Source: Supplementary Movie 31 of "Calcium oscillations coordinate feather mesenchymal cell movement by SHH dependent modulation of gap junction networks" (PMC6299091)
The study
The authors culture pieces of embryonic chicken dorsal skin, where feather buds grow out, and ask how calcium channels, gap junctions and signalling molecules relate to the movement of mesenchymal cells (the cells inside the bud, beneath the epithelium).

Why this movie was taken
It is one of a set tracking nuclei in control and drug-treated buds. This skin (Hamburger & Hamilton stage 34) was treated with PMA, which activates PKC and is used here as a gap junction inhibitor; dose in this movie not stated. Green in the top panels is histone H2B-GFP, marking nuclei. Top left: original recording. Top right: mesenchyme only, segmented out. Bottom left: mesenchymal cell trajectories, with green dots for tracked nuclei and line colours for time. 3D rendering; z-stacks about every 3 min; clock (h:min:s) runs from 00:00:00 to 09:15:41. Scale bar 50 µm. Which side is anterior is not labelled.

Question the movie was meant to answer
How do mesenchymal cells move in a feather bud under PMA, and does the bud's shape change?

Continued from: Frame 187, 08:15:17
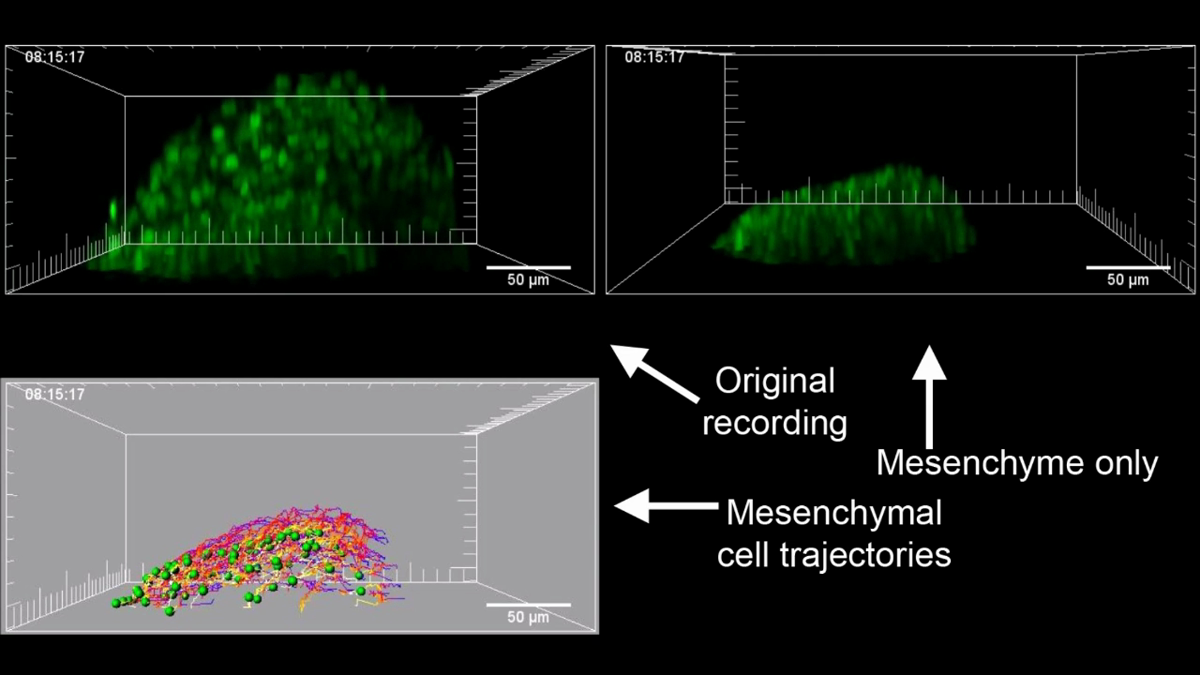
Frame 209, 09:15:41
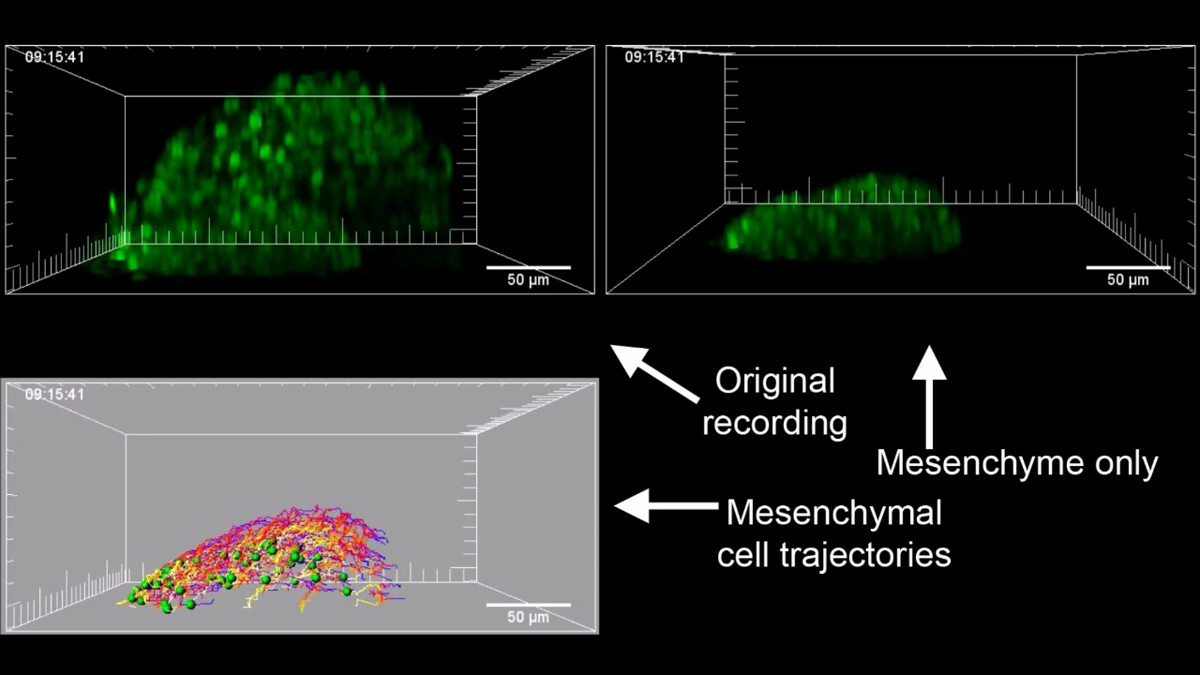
The mesenchymal core now moves faster toward its gentle flank, while the epithelium has almost stopped. Nuclei in the upper core and on its steep side travel about 8 µm in the last hour and sink a few micrometres, and those near the foot advance about 3 µm, so the core is still being shortened as it shifts. Its crest sinks about 5 µm and its steep base draws inward by about 8 µm. Tracked nuclei near the crest again sit lower, and one near the steep base lies about 8 µm further in, so the retreat is largely real movement, perhaps with compaction or flow along the viewing direction. Dimming and lost tracks, including at the foot, still exaggerate the loss.

Cap nuclei over the gentle flank rise only 1–2 µm with little sideways travel, though the isolated nucleus outside the cap rises 3–4 µm. The core's continued movement therefore doesn't depend on the sheet sliding over it at the same time. The summit stays level, probably still cut off at the top of the imaged volume.

Over nine hours under PMA, the mesenchymal cells move largely together, sideways and down, while the cap slides the other way and rises without a clear elongated, directional outgrowth. This fits impaired elongation, but lost coupling, PKC's other effects and culture stress can't be told apart here.

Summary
A feather bud lengthens as its epithelium and mesenchyme signal to each other. In normal buds, mesenchymal cells move distally as a collective, which needs connexin-43 gap junctions (PMC8214094). PMA acts through PKC, which phosphorylates connexin 43 and lowers its permeability (PMC9877470), but it also affects adhesion, cytoskeleton and proliferation.

At 00:00:00 H2B-GFP nuclei show a lopsided mesenchymal core beneath an epithelial cap. Until 01:04:25 both layers shift together, mostly by shared drift. By 02:12:52 the core still creeps toward its gentle flank but the cap no longer follows. From then until 08:15:17 the cap slides toward the steep side and rises, while the core moves the other way and, from about 03:00, sinks. After 07:02:48 the core's steep side catches up on its foot, so the core shortens. In the last hour the cap almost stops but the core speeds up. By 09:15:41 the crest has dropped about 20 µm and the summit has risen at least 20 µm, reaching the probable top of the imaged volume by about 07:39.

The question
Partly answered. Under PMA, mesenchymal cells keep moving, largely together, but sideways and down rather than outward. The bud's shape does change: the cap rises while the core flattens and shifts, with no clear elongated, directional outgrowth.

In three companion recordings (Supplementary Movies 28–30, treatments not given here) the core's crest ends 30–50 µm higher after about nine hours, and core and cap move broadly the same way. The sinking, oppositely moving core here differs from all three, but which is the matching control is unknown. Anterior is unlabelled and coupling isn't measured, so the missing elongation can't be assigned to gap junctions. In other cells prolonged phorbol ester treatment degrades PKC and coupling recovers (PMC9877470), so block throughout nine hours can't be assumed.

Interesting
After the first hour, cap nuclei move about 20 µm toward the steep side and upper core nuclei about 30 µm toward the gentle flank. Rolling of the whole bud doesn't account for this, because the cap turns and the core hardly does. I'm fairly confident of the opposed sliding, not its cause. Two-colour labelling of the layers, a basement-membrane label and drift beads would show where they slip.

The epithelial summit and mesenchymal crest separate by roughly 40 µm. Epithelial thickening is possible, since repeated phorbol ester treatment thickens mouse epidermis (PMC5793050), though over days; swelling or detachment could also do it. Membrane labels with EdU would distinguish these.

Mesenchymal nuclei dim by about 40% while bright cap nuclei on the gentle flank don't, and tracked nuclei fall to about half; in the three companion recordings tracked nuclei hold or increase. The sinking core may lie under more scattering tissue, or its cells may die or leave the volume. The dimming is clear; the cause is a guess. Caspase staining and end-point imaging of cleared tissue against vehicle controls would help.

